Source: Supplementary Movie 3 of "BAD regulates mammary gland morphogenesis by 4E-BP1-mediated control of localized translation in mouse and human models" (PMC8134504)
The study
The authors ask what BAD and its phosphorylation do in mammary gland development, using mice and human MCF10A breast epithelial cells grown in 3D Matrigel and collagen-I gel. There the cells form multicellular cysts, and cells at the edge can extend protrusions into the gel.

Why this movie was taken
It combines BAD variants with knockdown of 4E-BP1, a repressor of mRNA translation. MCF10A cells lacking their own BAD express either wild-type human BAD (WT, top row) or BAD with three serines changed to alanine so they cannot be phosphorylated (3SA, bottom row). Columns, left to right: no shRNA, control shRNA, 4E-BP1 shRNA. Imaging is bright-field, with no fluorescent marker. Asterisks were added by the authors: red for protrusions they called stable, green for unstable. Filming began on day 3 of culture and lasted 24 h; the printed clock runs from 00 to 24 hrs over 25 frames, about one per hour. No scale bar is visible in the frames shown.

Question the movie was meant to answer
How do protrusions of the cysts behave over time with each BAD variant, with and without 4E-BP1 knockdown?

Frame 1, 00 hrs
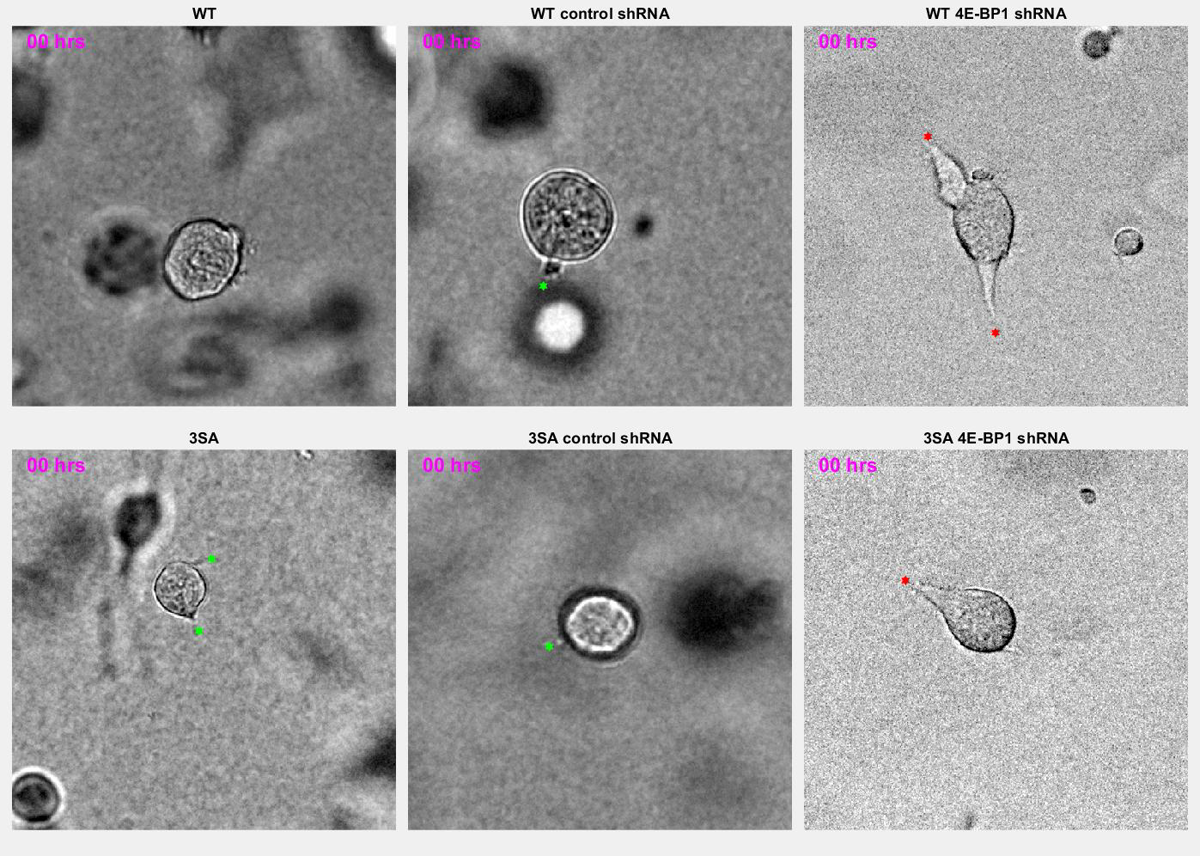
Small MCF10A cysts, three days into culture, are probing the surrounding Matrigel and collagen-I, and the two with 4E-BP1 knocked down already have the most developed protrusions. In such gels, epithelial cells generally extend by actin-driven pushing and adhesion to collagen. A lasting extension probably also needs new protein: breast cancer cells with translation blocked still start protrusions but cannot hold them (PMC4643311). 4E-BP1 restrains that supply by binding the cap-binding factor eIF4E, so its loss should ease translation initiation. BAD is best known as an apoptosis regulator held in check by serine phosphorylation. 3SA cannot receive that phosphorylation, so the experiment asks whether BAD's phosphorylation state affects protrusions and whether removing 4E-BP1 changes the outcome.

The WT knockdown cyst is drawn out at opposite ends, with what looks like a distinct cell body leading one extension. The 3SA knockdown cyst tapers into one long process and carries a fine, unmarked spike at its rear; the authors call the long extensions stable. The WT cyst is compact with no marked protrusion, and the WT control has only a short stub. The 3SA cyst carries two short, thin extensions, while its control is rounded with a barely resolved one; defocus could hide finer processes there. These are marked unstable, but stability cannot be judged from one time point, or generalised from one cyst per condition.

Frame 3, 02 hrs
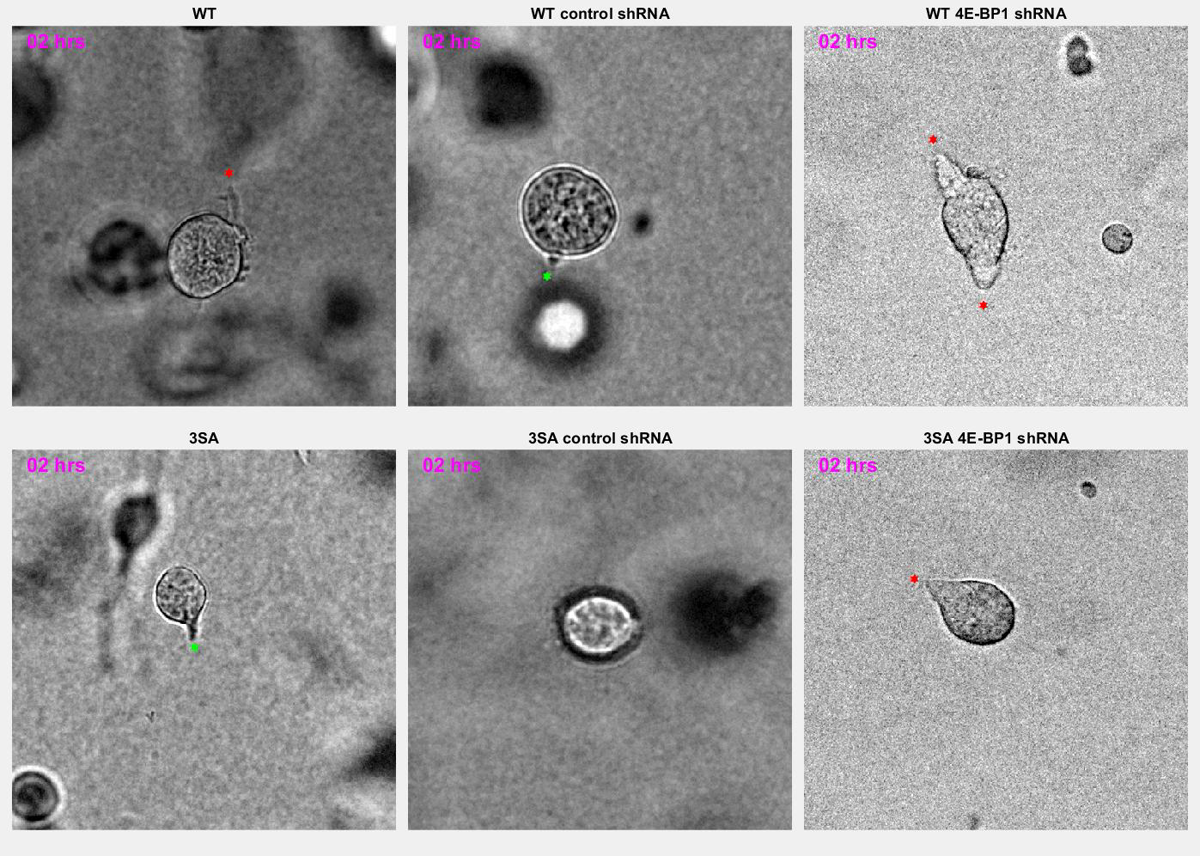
The protrusions are being remodelled within an hour or two, and the cysts differ in whether an extension survives that turnover. The WT cyst has pushed out a thin new process, barely started at 01 hrs and now about half a cyst diameter long. The WT control is meanwhile drawing its stub in, to little more than half its starting length. The 3SA cyst has lost one of its two extensions while the other grew longer and thicker, and its control no longer shows its faint one, though defocus makes that loss less certain.

Both 4E-BP1 knockdown cysts keep their main protrusions, but at changing length. In WT, the long thin process shortened into a broad cone, and the opposite extension drew in a little. In 3SA, the process lengthened, then pulled back to a shorter taper, and the fine rear spike was gone by 01 hrs, so knockdown does not preserve every extension. "Stable" therefore means persistent here, not fixed in length. Such quick reversals probably reflect actin assembly, myosin pulling and adhesion turnover; translation more likely affects whether a protrusion is sustained, which two hours cannot test.

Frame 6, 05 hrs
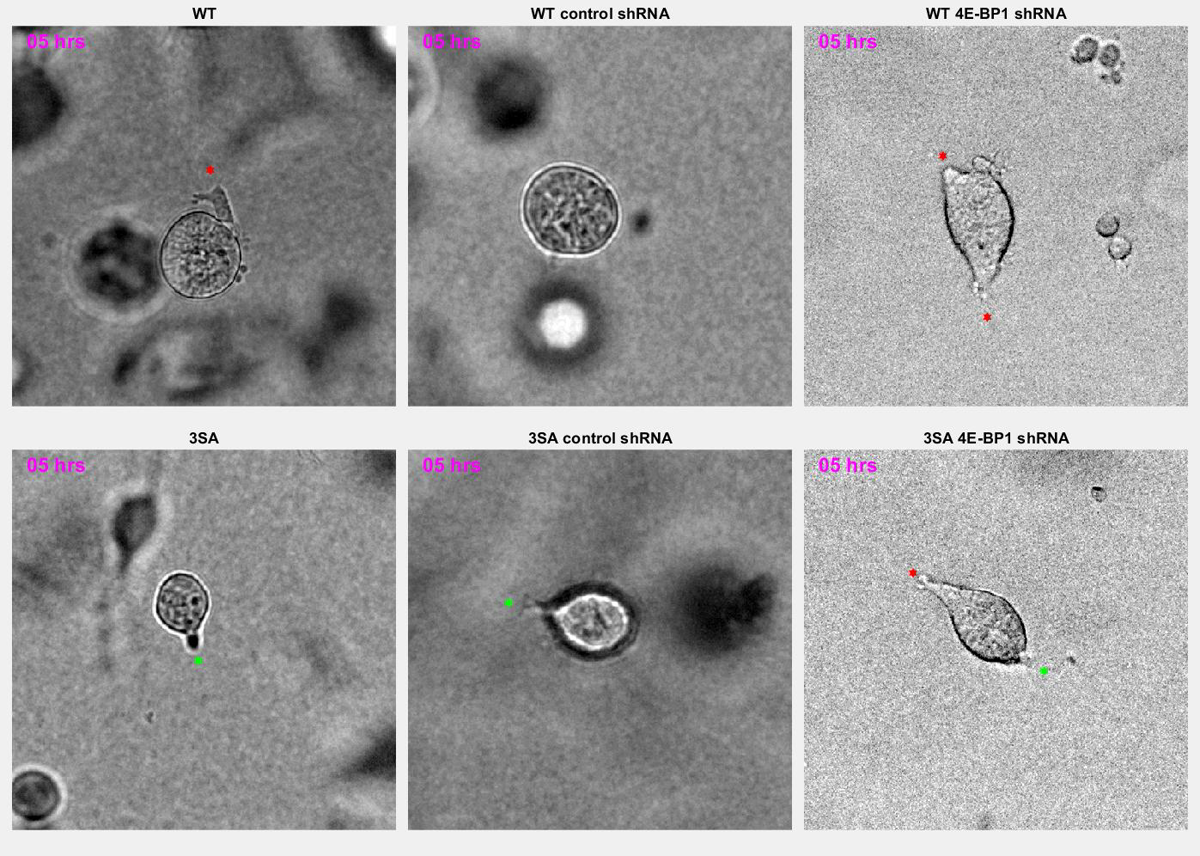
Protrusions are now separating into ones that are reshaped and kept and ones that are withdrawn. The WT cyst's thin process lengthened until 03 hrs, then shortened into a broader, forked extension by 05 hrs. That fits cytoplasm filling a process anchored to matrix while its tip probes a new direction, probably through fresh actin branching. The WT control reduced its stub to a nub by 03 hrs and to a faint trace at the same spot by 04-05 hrs, and started nothing elsewhere.

The WT knockdown cyst shot out a long process from its lower cone within an hour, then pulled most of it back, while the opposite extension shrank to a blunt corner; both sites persist. A round cell nearby became a pair by 03 hrs, probably by division.

The 3SA cyst's process lengthened, then shortened to a dark knob, and its control has held a thin process since 03 hrs. The 3SA knockdown cyst stretched and sprouted a second protrusion, marked unstable, on the rear face where its early fine spike had been. It has already withdrawn one extension from that face, so losing 4E-BP1 does not make every protrusion persist.

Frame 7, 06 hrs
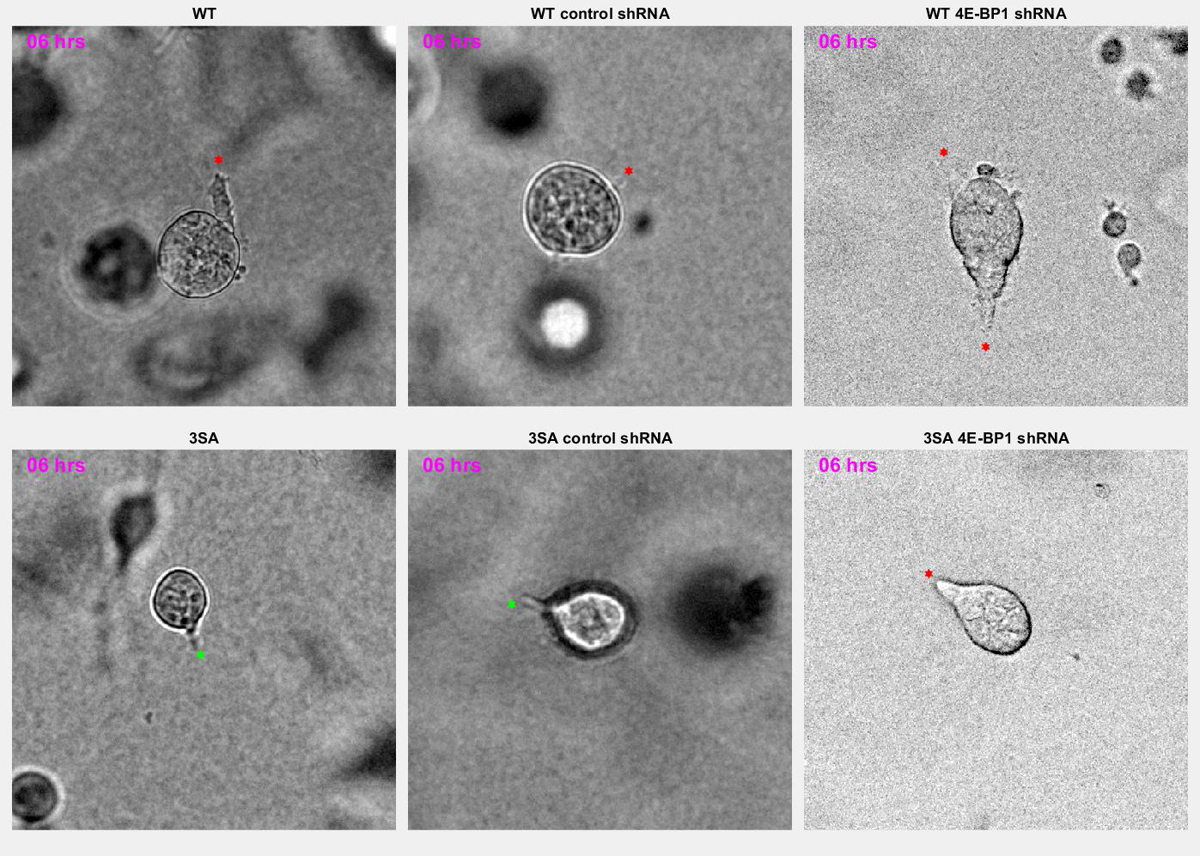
The 3SA knockdown cyst has withdrawn the protrusion at its rear within the hour, leaving a smooth, rounded edge, while its older process shortened into a broad cone. The cyst is back to a single axis and less stretched, as expected if the rear adhesions to matrix let go and actomyosin pulled the cell edge in. Easing the translational brake evidently did not rescue this young protrusion, and the surviving one may simply be better anchored.

The WT process has resolved its fork into one longer, tapered extension, so the branch was probably a brief search for direction. The WT control has put out a faint, short new process, so its earlier loss did not end its ability to protrude. The WT knockdown cyst has re-extended its lower process from the same site, suggesting a lasting site of protrusive activity, while its upper corner has become a barely visible thin process.

The 3SA cyst's dark knob has thinned to a fine process, and its control's is little changed.

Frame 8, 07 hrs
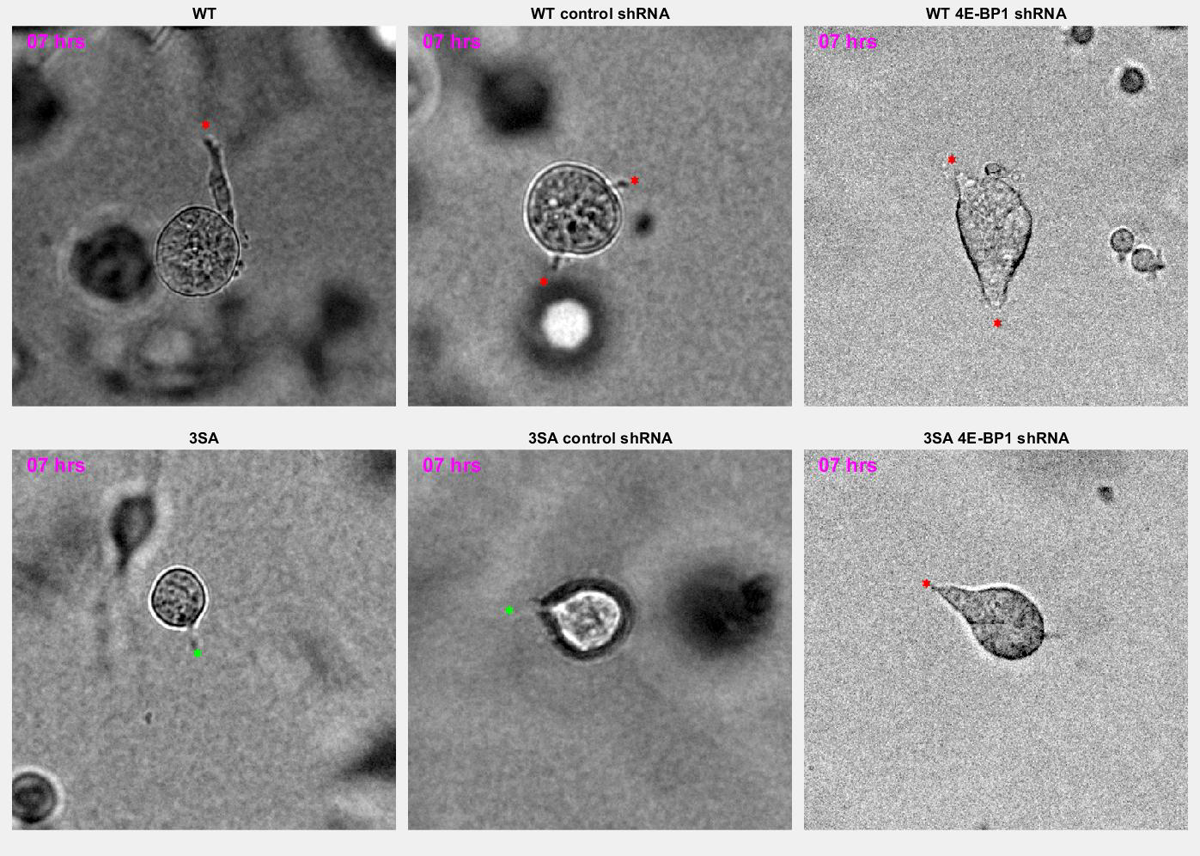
Protrusive activity is strengthening in the WT cysts without knockdown, while the 3SA cysts keep only weak processes. The WT process has advanced to nearly a cyst diameter, with a thick lower part and a narrower tip, as if cytoplasm, or possibly a cell, is following a leading edge that grips the matrix. The WT control has reinforced its faint process and regrown a second short one from the spot where its first stub was withdrawn. That site was probably never erased, perhaps because adhesions or deformed collagen remained there, and its reuse did not require 4E-BP1 loss.

The WT knockdown cyst has pulled its lower process back to a blunt cone while its upper corner broadened into a clearer extension. Both sites persist, but activity has shifted between them.

The 3SA process has thinned, and its control's has faded to little more than a pointed corner, probably through retraction. The 3SA knockdown process is longer and sharper, and its rear carries a faint new spike, perhaps renewed probing; a focus change explains the body's altered contrast.

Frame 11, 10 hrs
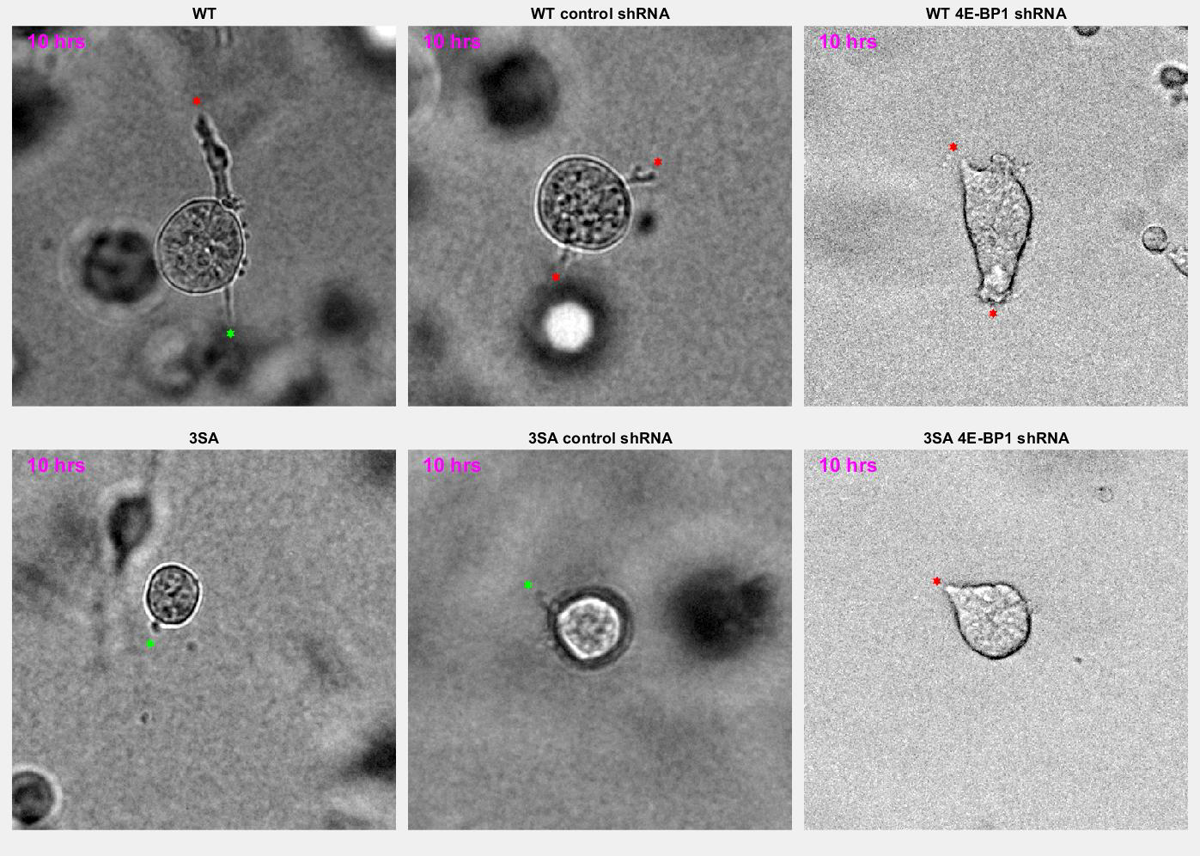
The WT cyst is building on an extension it already holds, the WT control nearly loses one of its two before restoring it, and the 3SA cysts without knockdown replace theirs. The WT process thickens along its length and advances, consistent with cytoplasm or a cell moving into an anchored track. On the cyst's opposite side, a fine process appears by 08 hrs and lengthens to 10 hrs, though the authors mark it unstable. In the WT control, one process lengthens and forks. The other, at the old stub's site, shrinks to a nub at 08 hrs and a trace at 09 hrs, then re-forms there by 10 hrs. The authors mark it stable throughout, so the label evidently describes a returning site more than an unbroken process.

The 3SA process is gone by 08 hrs, when a nub appears elsewhere on the edge and becomes a short process by 09 hrs. Its control loses its marked point at 09 hrs, then shows a thin spike at 10 hrs. Protrusion can evidently start in 3SA cysts; what seems weak is consolidation, perhaps poor adhesion or supply.

The WT knockdown cyst's lower tip narrows, then spreads into a blunt, irregular end, probably ruffling. The 3SA knockdown cyst loses its rear spike by 08 hrs and rounds up, but keeps a shortened cone at its old site.

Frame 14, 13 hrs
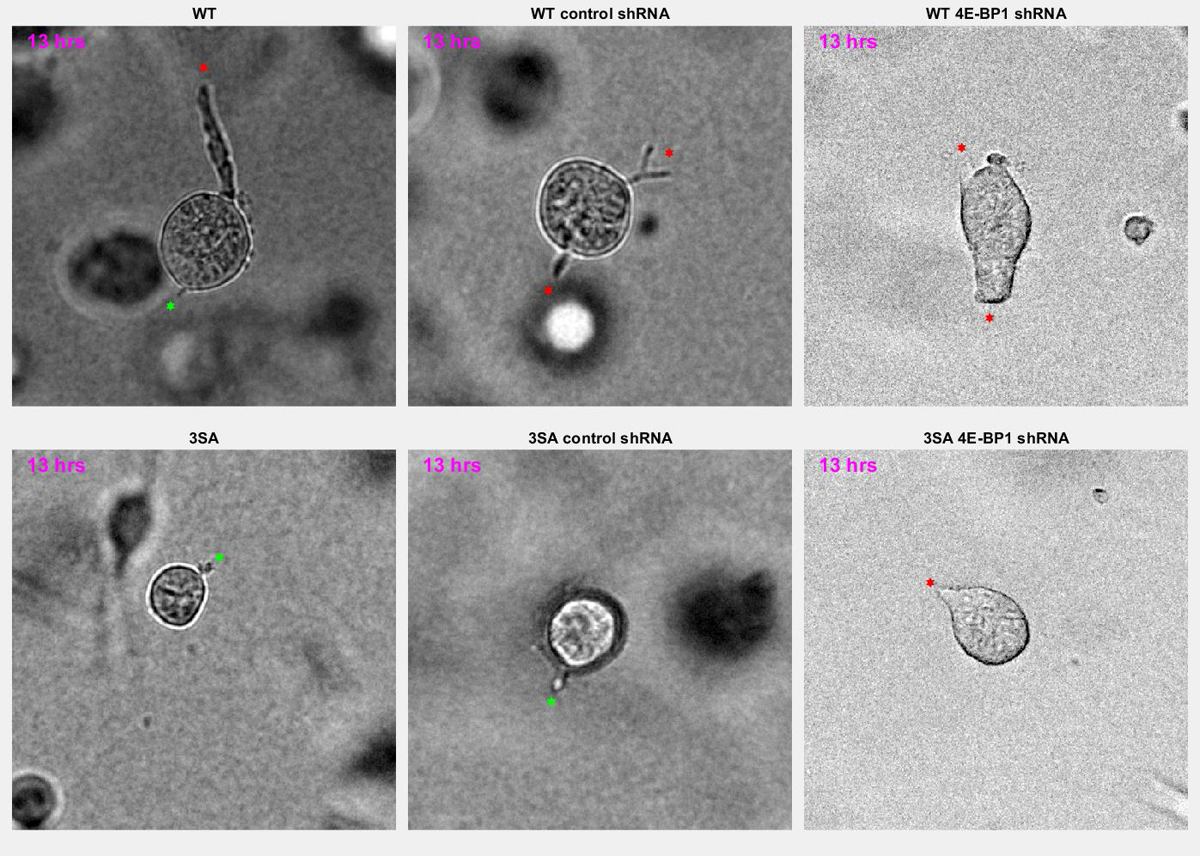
The 3SA cysts without knockdown can start protrusions but keep losing the site. By 11 hrs both are bare, and by 12 hrs each has a new short process on a different part of its edge; the control's grows by 13 hrs and ends in a small bulb. This supports weak consolidation, although cyst rotation between hourly frames could also shift the sites. The 3SA knockdown cyst instead extends, blunts and re-sharpens its process at the same place, as if an anchored base outlasts the changing tip.

The WT process has lengthened to clearly more than a cyst diameter and stays thick. The same cyst lost its fine opposite process by 11 hrs and put a short one elsewhere by 12 hrs, so fate is partly decided locally, probably by adhesion, and not just by cell-wide translation. In the WT control, the fork has opened into two longer branches and the other process has thickened. The WT knockdown cyst has broadened its lower end into a square tip, while its upper corner is now barely visible.

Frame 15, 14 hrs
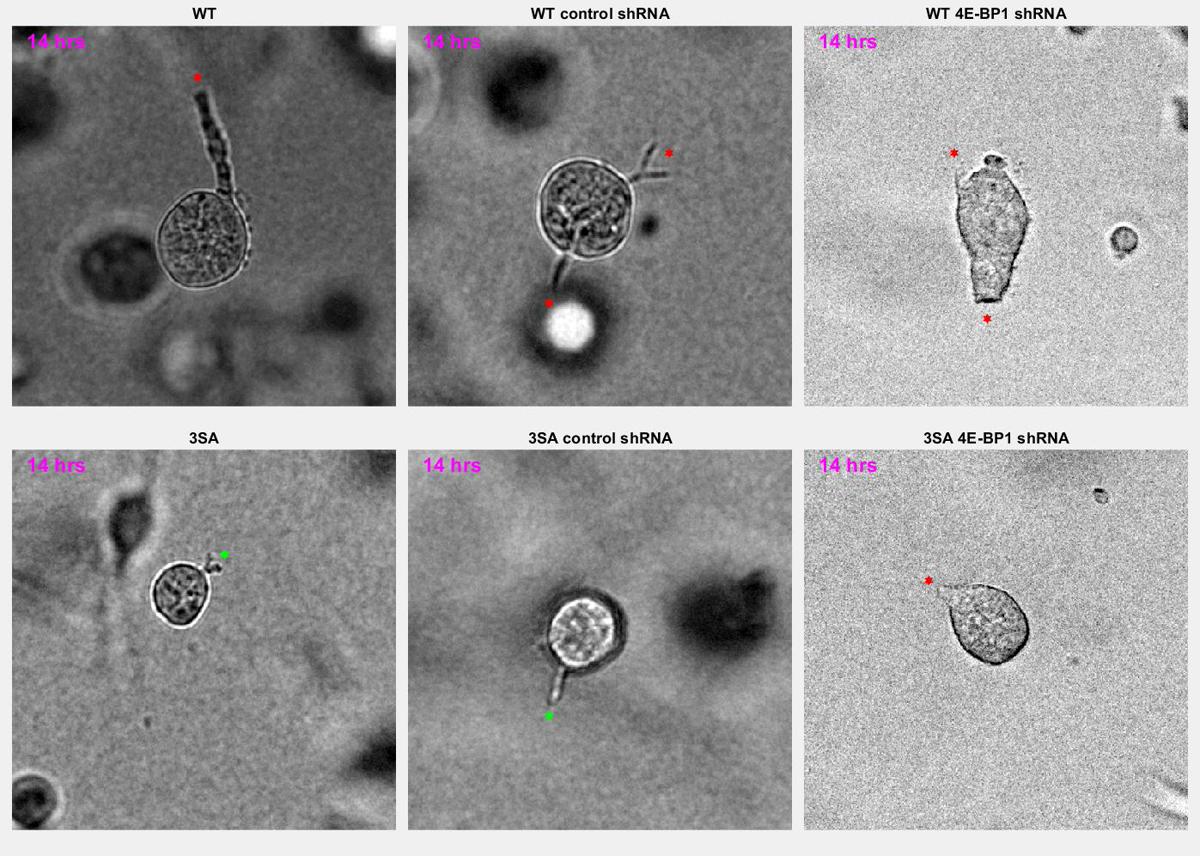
The cysts are now sorting old protrusions from young ones, and growth alone does not predict which last. The WT cyst has withdrawn the short opposite process it put out by 12 hrs, while its long one holds nearly the same length and looks more beaded, perhaps from unevenly distributed cytoplasm. Losing one while keeping the other again points to local anchorage. The WT control has lengthened its lower process, which lines up with a streak across the cyst, possibly a cell elongating outward, and both branches of its fork persist.

The 3SA control has extended its process for another hour and replaced the terminal bulb with a straight shaft, so unphosphorylatable BAD does not block elongation; the authors still mark it unstable. The 3SA cyst keeps its short, knobbly process at the same site. Both knockdown cysts retain their main sites: the WT lower end narrows slightly, and the 3SA process becomes thinner and fainter, probably remodelling rather than retracting fully.

